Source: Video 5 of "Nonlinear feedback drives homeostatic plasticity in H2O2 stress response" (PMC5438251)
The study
The authors grow Saccharomyces cerevisiae in a microfluidic device that constantly renews the medium, so that the external H2O2 level can be set and changed over time. They film single cells and their descendants and test how the cells respond to different doses and time patterns of H2O2.

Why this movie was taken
It is part of the description of cells switched abruptly from H2O2-free medium to 0.6 mM H2O2, at t = 300 min (5 h 00 min on the printed clock). Single panel: phase contrast in grey, with propidium iodide (PI) fluorescence overlaid in red. PI (5 µg/ml) is in the flowing medium; it is a vital stain that enters cells whose membrane has lost its integrity. The exact strain is not stated for this movie. The clock runs from 0 h 00 min to 81 h 18 min, about 18 min per distinct image (worked out from the frame count). White bar 5 µm.

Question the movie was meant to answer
What happens to the cells after the switch to 0.6 mM H2O2, do any take up PI, and if so which and when?

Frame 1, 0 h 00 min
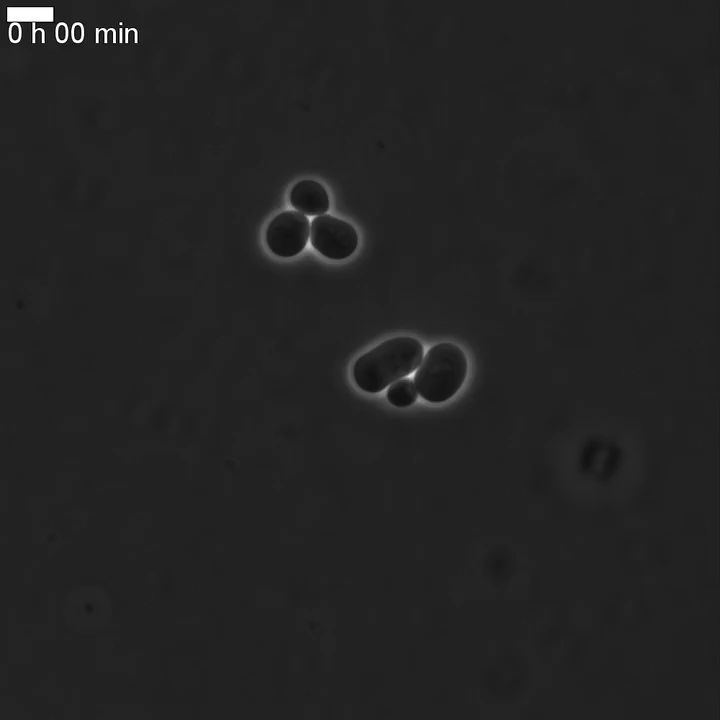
These budding yeast are unstressed and five hours from the peroxide switch. They sit in two small clusters of three cell bodies each, probably a few mothers with recent daughters or buds. A yeast cell multiplies by growing a bud, passing it a nucleus and organelles, then sealing the neck. The smallest body, about 3 µm across and wedged between two large cells, is probably a bud or a newborn daughter, though no neck is resolved. The size range, up to roughly 7 µm long, fits an actively cycling population, but one frame cannot show growth.

All the cells are evenly phase-dark with smooth outlines, as expected of dense, intact cytoplasm, and none carries PI signal, so their plasma membranes are still excluding the dye.

From other work, H2O2 enters yeast readily and oxidises protein thiols. Peroxiredoxins such as Tsa1, together with catalases, remove it using NADPH-supported thioredoxin and other reducing systems, while the transcription factor Yap1 senses the rise and induces more of these enzymes. That induction takes time, and the flow keeps renewing the external H2O2. The abrupt step to 0.6 mM therefore tests whether scavenging can catch up before damage stops division or kills the cell, and whether neighbours and descendants share one fate.

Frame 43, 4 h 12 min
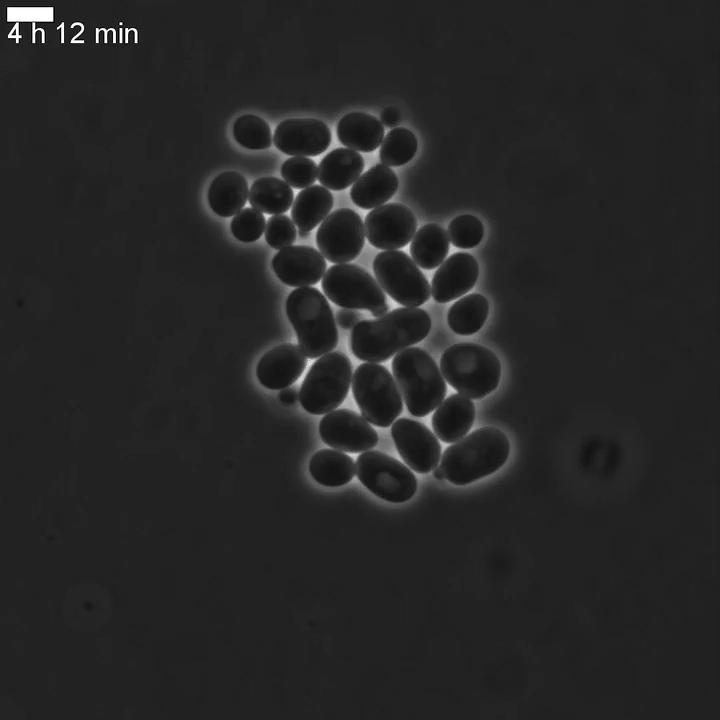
The yeast are multiplying exponentially in peroxide-free medium, 48 minutes before the switch. Six cell bodies have become roughly 35 to 40, counting small buds, a doubling about every 95 minutes, which is typical of well-fed budding yeast. The smallest body of the first frame was very likely a bud: it reached near-adult size within 54 minutes and carried a tiny bud of its own by 1 h 30 min. The two founder clusters grew into contact at about 2 h and now form one single-layered colony.

Buds of several sizes coexist, so the cells are out of step in the division cycle and will meet the peroxide at different stages. Pale rounded inclusions, clearest in several of the larger cells, are probably vacuoles.

No cell has taken up PI, so membranes remain intact through this rapid growth. Any later arrest or staining can be judged against this healthy baseline, in cells that have not yet been induced by added peroxide.

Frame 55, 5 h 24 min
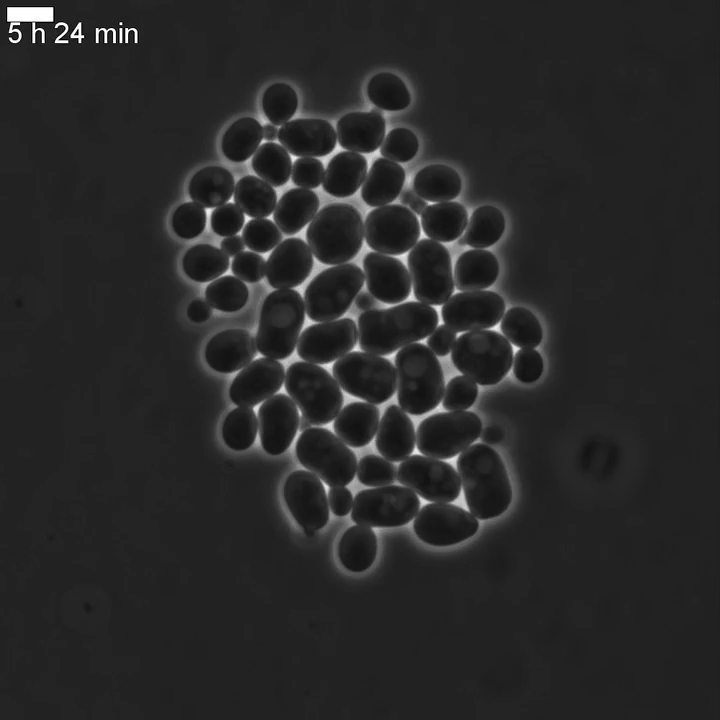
The peroxide is already slowing the yeast, at most 24 minutes after the switch. The colony's footprint grew 11 to 14% in each 18-minute step before and across the switch, but only about 5% between 5 h 06 min and 5 h 24 min. So growth has fallen by more than half without yet stopping outright. A companion movie at the same dose measured mean growth per cell dropping from about 12 minutes after the switch. Cell bodies still rise from roughly 37 to just over 60, counting buds, but most of that gain came before peroxide could act. After 5 h 06 min a few new buds appear between large neighbours and small ones still enlarge, probably in cells already committed to division.

No cell takes up PI, so plasma membranes remain intact. That does not mean the cells are undamaged: thiol oxidation precedes membrane failure. In another companion movie, at 0.4 mM, Yap1 is in the nucleus by about 18 minutes after the switch, while the scavengers it induces build up more slowly. The pale vacuole-like inclusions were already changing shape and number before the switch, so they are not evidence of stress.

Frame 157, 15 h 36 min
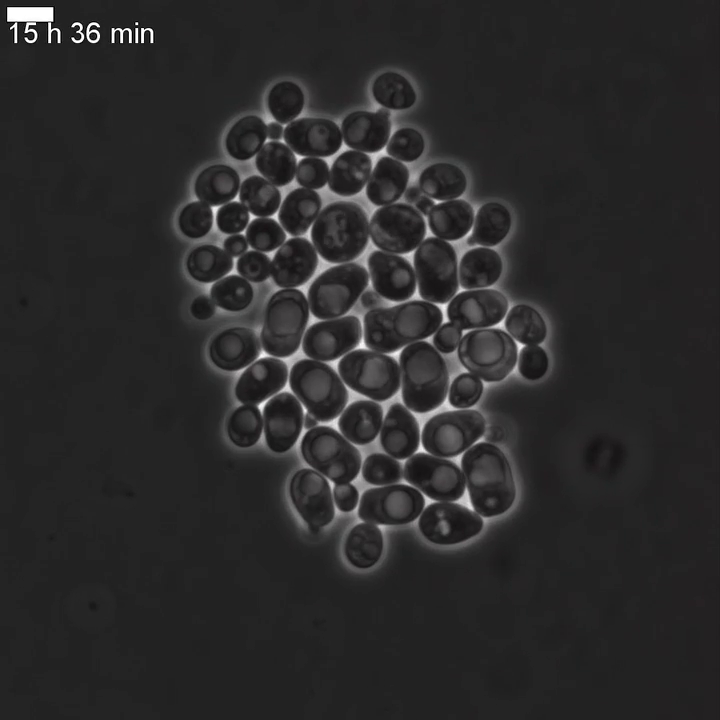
The peroxide has stopped the whole colony from growing, and quickly. Its footprint levels off by about 5 h 42 min, some 42 minutes after the switch, and then shrinks by only about 2%; a companion movie at the same dose also reached zero growth within about 40 minutes. About 65 cell bodies, counting small buds, keep the same neighbours and nearly the same outlines for ten hours, time for about six doublings at the earlier pace. The bud growth noted at 5 h 24 min was therefore only a brief carry-over. Small buds stall alongside large ones, so growth itself has failed at several cycle stages, rather than at one cell-cycle checkpoint.

The cells still remodel internally. By 7 h 12 min, many have fewer, larger vacuoles, which slowly expand until one compartment fills much of the cell, suggesting vacuole fusion; enlarged, fused vacuoles are reported in stressed yeast elsewhere (PMC13470552). Reduced TORC1 signalling and autophagy could contribute, but neither is reported here. Timing varies: two large round cells stay uniformly dense until about 10 h 30 min, then become mottled. Paler cytoplasm in some cells probably reflects lost or diluted content.

No cell shows PI, so membranes still exclude it. Scavenging has evidently not restored growth, but arrest and death cannot yet be distinguished.

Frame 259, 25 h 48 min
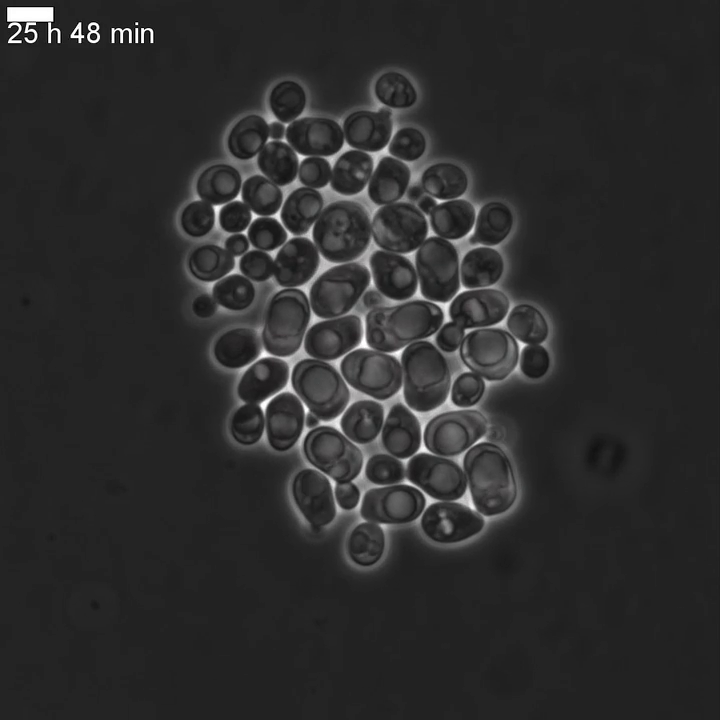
The colony remains in a non-proliferating state nearly 21 hours after the switch. The same roughly 65 bodies, including the stalled small buds, keep their places and outlines, so the population shows no sign of adapting its way back to growth.

Inside the cells, slow change continues. Several smaller cells that were dense or mottled now hold one large vacuole, consistent with continuing fusion and swelling, and many cytoplasms have paled further, probably through loss or dilution of dense content.

One cell on the colony's left edge changes abruptly. Its large, sharply bounded vacuole persists to 21 h 54 min, but 18 minutes later the interior is almost uniformly dark and stays so. The speed favours rupture or collapse of the vacuole, mixing its contents with the cytoplasm, over slow refilling with dense material. The cell does not shrink at that moment, as expected if the plasma membrane still held, but it has begun to shrink slightly by 25 h 48 min. A lower-edge cell loses vacuole contrast less clearly by 25 h 48 min.

Neither cell, nor any other, shows PI, so internal breakdown may precede plasma-membrane failure. PI exclusion therefore does not prove that the cells are viable.

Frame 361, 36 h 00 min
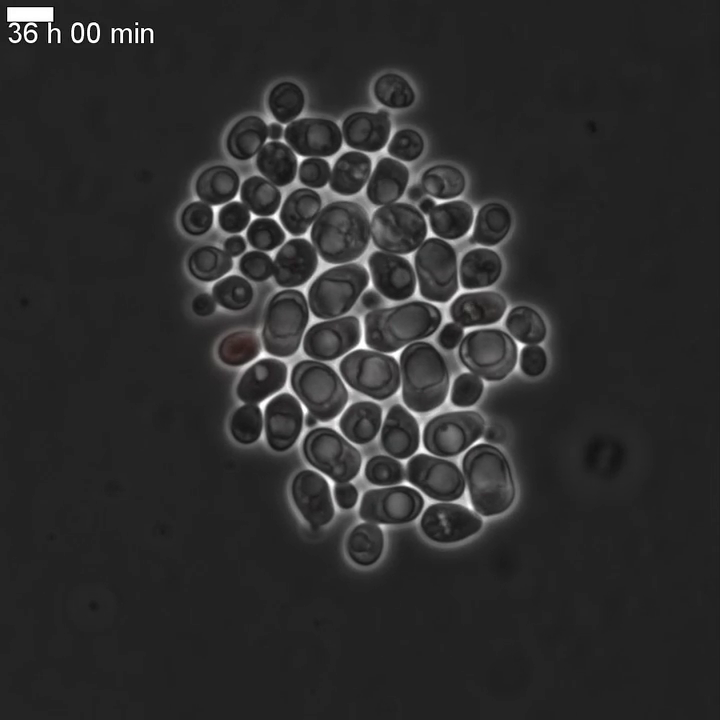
The first cell is now becoming permeable, about 22 hours after the switch. It is the left-edge cell whose vacuole vanished by 22 h 12 min: a weak PI signal is evident by 27 h 36 min, strengthens until about 33 h, then rises only slowly. Vacuole loss thus preceded detectable PI by more than five hours, supporting internal collapse before membrane failure. The cell also shrinks as PI arrives, losing about a third of its projected area between 24 h and about 29 h 30 min, then holding that size. It has probably lost turgor, with ions and water escaping before much dye could enter. The gradual rise suggests a progressive leak rather than sudden bursting. PI binds DNA and RNA, which could explain staining throughout the cell.

Other cells are entering the first step. A small lower-left cell turns uniformly dark by 29 h 42 min. In a small cell on the colony's right side, the round vacuole crumples around 30 h 54 min and is gone by 32 h 42 min, and a still smaller body near it loses its vacuole by 33 h 54 min. Vacuolar rupture, possibly releasing acid and hydrolases, would fit; in H2O2-induced death, the vacuolar protease Pep4 has been reported to degrade nuclear-pore proteins (PMC6206407). None of these shows PI yet.

The remaining cells stay arrested and PI-negative, many with large intact vacuoles, so collapse is asynchronous despite the shared peroxide exposure.

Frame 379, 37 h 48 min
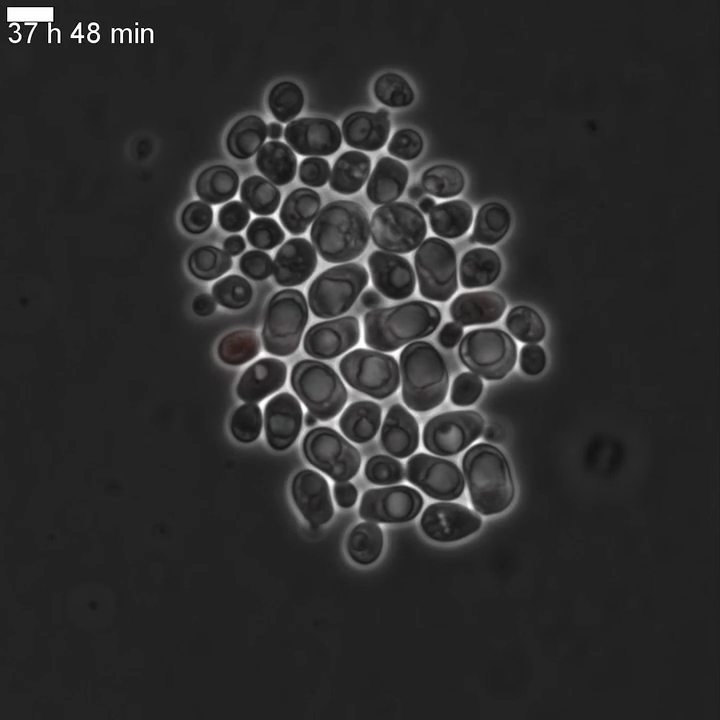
A second cell is now losing its plasma-membrane barrier, about 32 hours into the peroxide. It is an elongated cell on the colony's right side, across the colony from the first, so the failure is not spreading from neighbour to neighbour. At 36 h 00 min it still held a bright, irregular inclusion, probably a crumpled vacuole. This faded over about half an hour, leaving a darker interior, and weak PI became clear by roughly 37 h 12 min. The signal is patchy and stronger toward one end; dye binding around the nucleus is possible, but no nucleus is resolved.

The order repeats that of the first cell, internal collapse then leakage, but the lag is about one hour rather than five. The two cells whose vacuoles had already vanished, at the right and lower left, still exclude PI, so vacuole loss does not set a fixed delay to membrane failure. The other cells remain arrested and largely unchanged.

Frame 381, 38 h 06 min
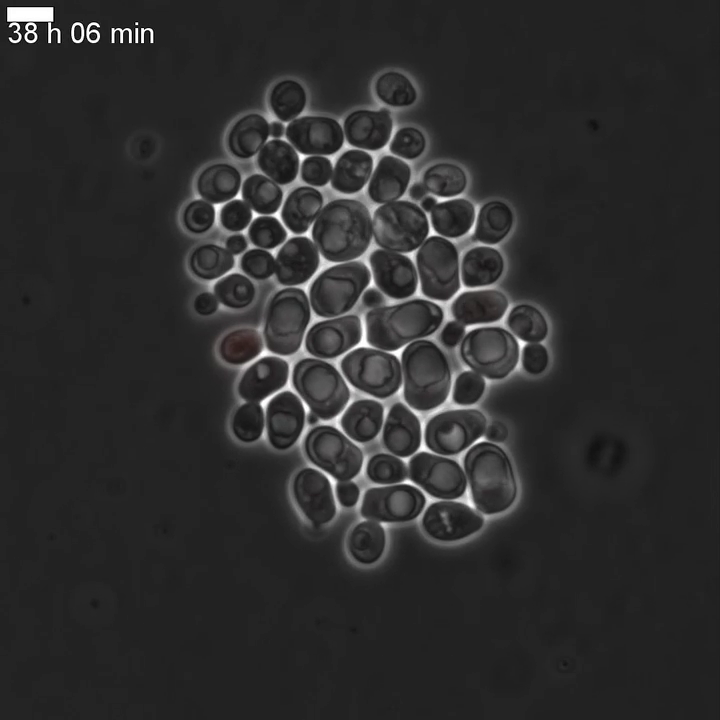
Little changes over these 18 minutes. The second leaking cell stays PI-positive, so its membrane failure looks lasting rather than a brief flicker of signal. Its stain remains weak and patchy, but no longer clearly favours one end; dye redistributing through disordered cytoplasm could explain this, though the difference is small. The first cell's signal is essentially steady, consistent with uptake having levelled off.

No third cell takes up PI, including the immediate neighbours of both stained cells, which still fits failure set by each cell's own state. Most of the others keep sharply bounded vacuoles and the same outlines, with no new buds, so the arrest holds.

One cell at the colony's lower right contains a bright, irregular inclusion that shifts slightly in shape, resembling the one that preceded leakage in the second cell. It may be a collapsing vacuole, but this cell still excludes PI, and the resemblance alone does not predict its fate.

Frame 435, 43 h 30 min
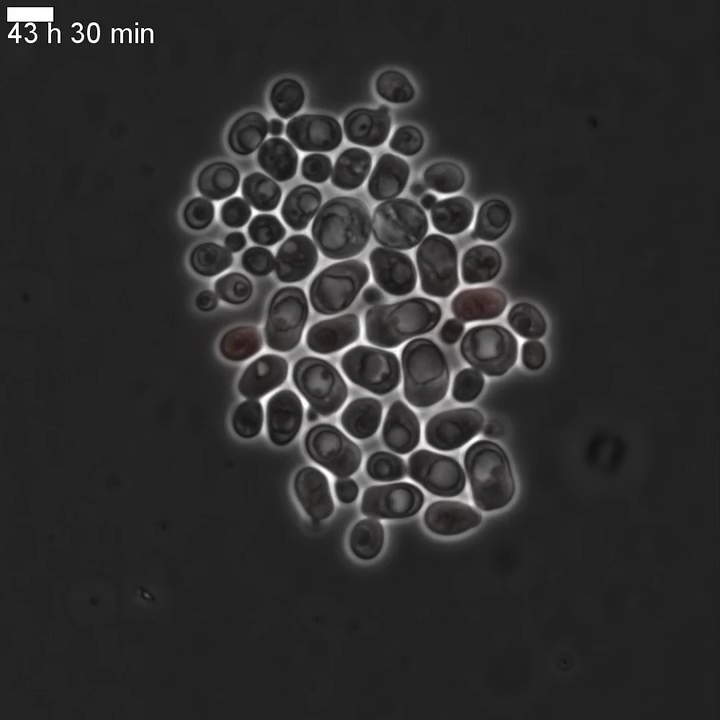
Cell death is now spreading through the arrested colony as a repeated internal collapse followed by leakage. A central-left cell shows the sequence best: its round vacuole shrinks, becomes a bright, irregular remnant by 40 h 48 min and vanishes by 41 h 42 min, then weak PI appears by 43 h 30 min. The lower-right cell flagged earlier loses its bright inclusion by 42 h 18 min, shrinks slightly and now carries a very faint PI signal, so that collapsing look was probably a real precursor. Loss of vacuolar membrane integrity, releasing acid and hydrolases, could drive this, but general energy failure could also collapse both membranes.

The second leaking cell stains about five times more strongly than at 37 h 48 min and more evenly, indicating further dye entry. A small body beside it is now faintly PI-positive too. That body emerged against this cell's side at about the time of the switch, so it is probably its stalled bud, and shared cytoplasm would explain the pairing.

Some PI-negative cells, mostly in the colony's centre and lower half, have shrinking or distorted vacuoles, so more may follow; an elongated lower-right one loses its bright vacuole remnant between 41 h 24 min and 42 h 36 min. Others still keep round vacuoles, and none resumes budding.

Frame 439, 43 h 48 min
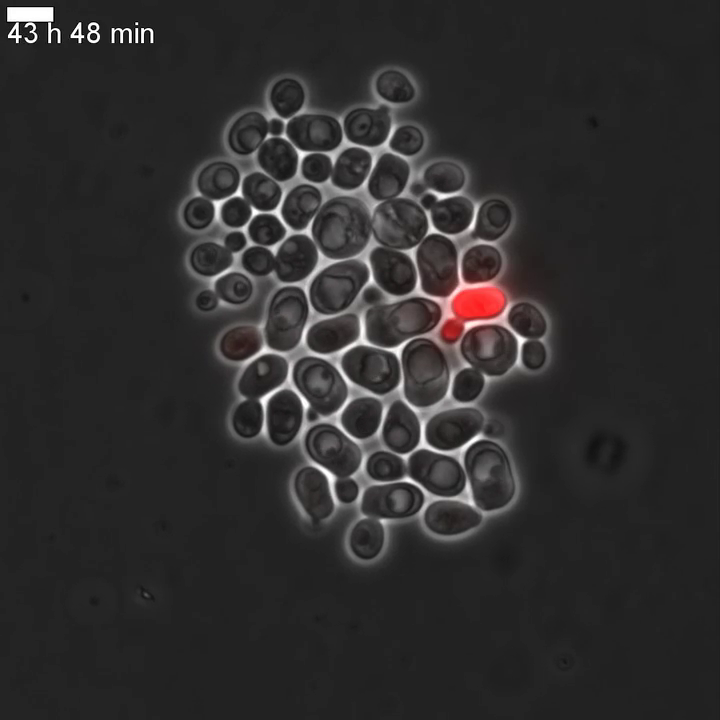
The plasma membrane of the second leaking cell has now failed outright, nearly 39 hours after the switch. Its weak PI signal, present for over six hours, jumps to intense, cell-wide staining within 18 minutes. PI brightens on binding nucleic acids, so this jump reports a flood of dye reaching RNA and DNA. The outline barely changes, as expected if the cell wall holds the ghost together.

The small body beside it brightens in the same interval, while the other neighbours do not. That strengthens the idea that it is the cell's stalled bud, sharing cytoplasm through an unsealed neck. Its dimmer stain could reflect its smaller volume or less nucleic acid.

This revises the earlier notes: the first cell's weak plateau was probably not completed PI uptake, and weak signal may mean only a slight leak, or even autofluorescence from oxidised material. The first cell and the faint central-left and lower-right cells have not made this jump, so their membranes may still be largely closed.

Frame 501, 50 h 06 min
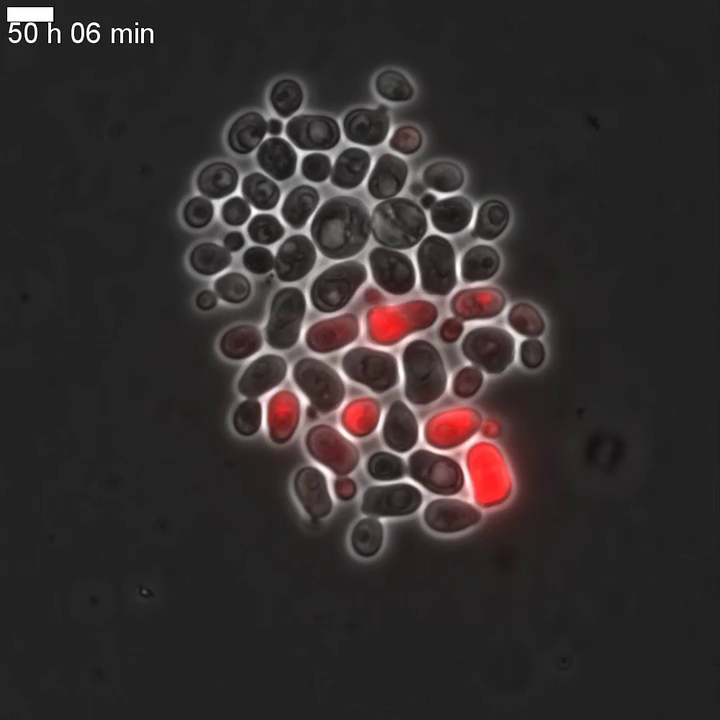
Plasma-membrane failure has become frequent: five more cells in the colony's lower half stain intensely, about 42 to 45 hours after the switch. Two show no obvious PI at 46 h 48 min, yet one floods by 47 h 42 min and the other by 48 h 00 min. By contrast, an elongated lower-right cell, whose vacuole remnant had already gone, leaks weakly from 45 h 00 min and ramps up over more than two hours before brightening fully with its attached-looking small body. The large cell at the lower-right edge loses its vacuole's sharp boundary by 48 h 54 min and is flooded by 50 h 06 min, again collapse before rupture.

Intense staining then fades. The second leaking cell has lost half its signal by about 47 h, keeping one bright spot, and two of the newer cells are dimming too. RNA degradation or leakage could leave PI mainly on nuclear DNA, though bleaching could contribute. PI brightness is therefore not a lasting measure of death.

Many other lower cells carry weak signal, while most upper cells remain PI-negative; a small upper-right cell is the exception, leaking weakly from about 48 h 54 min. Shared lineage or local conditions might explain this clustering, so purely cell-autonomous timing is less certain than I suggested.

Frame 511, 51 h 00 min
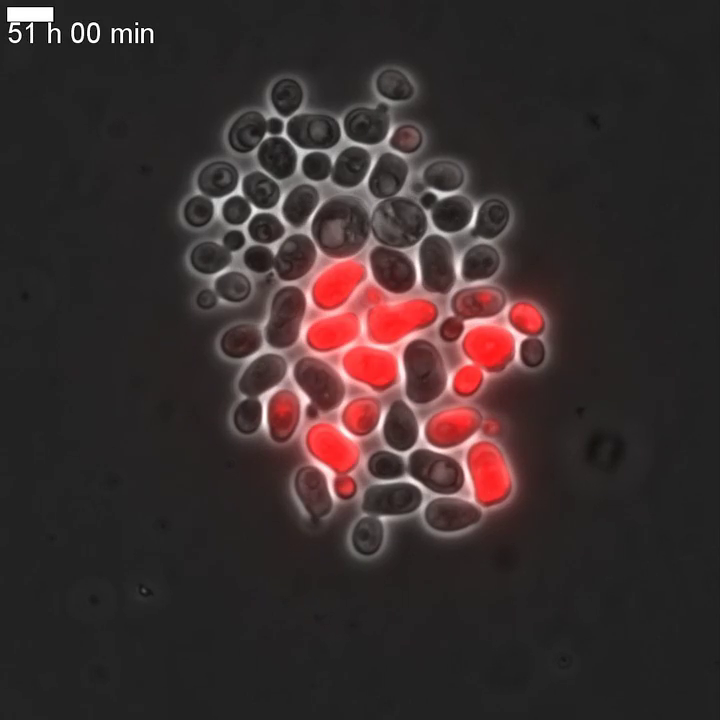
Plasma-membrane failure now comes in a burst, about 46 hours into the peroxide: at least eight more bodies in the colony's lower half flood with PI in 54 minutes, against five cells in the previous six hours. Another cell, stained mainly in one lobe at 50 h 06 min, fills completely by 50 h 24 min. The lobe that stained late still held a vacuole outline, so the vacuole and crowded cytoplasm probably kept dye out until it too gave way.

Most of the eight carried weak PI beforehand, some before any neighbour was bright enough to cast light on them, which favours a partial leak preceding rupture over simple autofluorescence. The cell at the upper border of the stained group still had a round vacuole at 50 h 06 min, lost it with patchy PI by 50 h 24 min, and was flooded by 50 h 42 min, so collapse to rupture can take well under an hour.

Several of these cells touch, so shared lineage, local conditions or lost peroxide scavenging may align their deaths. Yet some cells among them stay unflooded, most upper cells exclude PI, and the weakly stained first cell has not ruptured.

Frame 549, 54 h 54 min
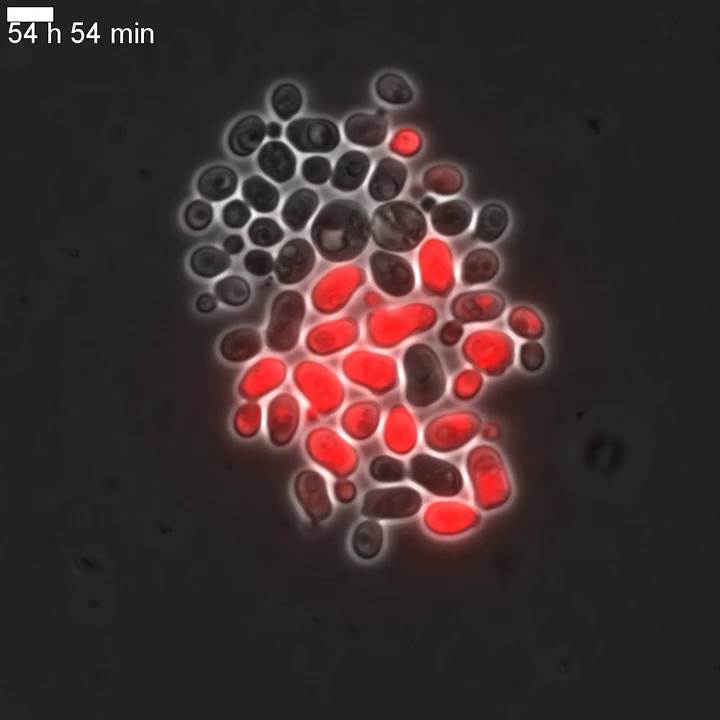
Plasma-membrane failure continues and has now reached the colony's upper half, nearly 50 hours into the peroxide. Six more cells flood with PI in about four hours, along with two small bodies, so the preceding burst was a brief cluster rather than the start of steady acceleration. The upper-right small cell, leaking since about 49 h, brightens progressively over more than five hours and is flooded by 54 h 54 min, far from the lower group.

Leak and rupture remain separable. One lower-left cell strengthens by 52 h 30 min and floods by 52 h 48 min. Its left neighbour brightens at 53 h 06 min, while the small cell below it is still dark, and both are flooded 18 minutes later. The small cell, whose vacuole had been gone for about a day, may be a stalled bud reached through a neck; a sealed-off daughter rupturing in step is also possible. Yet a central cell surrounded by flooded ones leaks only weakly.

Several upper cells lose sharply bounded vacuoles while excluding PI, as does a lower cell with only faint signal, so internal collapse is probably still spreading ahead of rupture. Others retain vacuoles, and nothing buds.

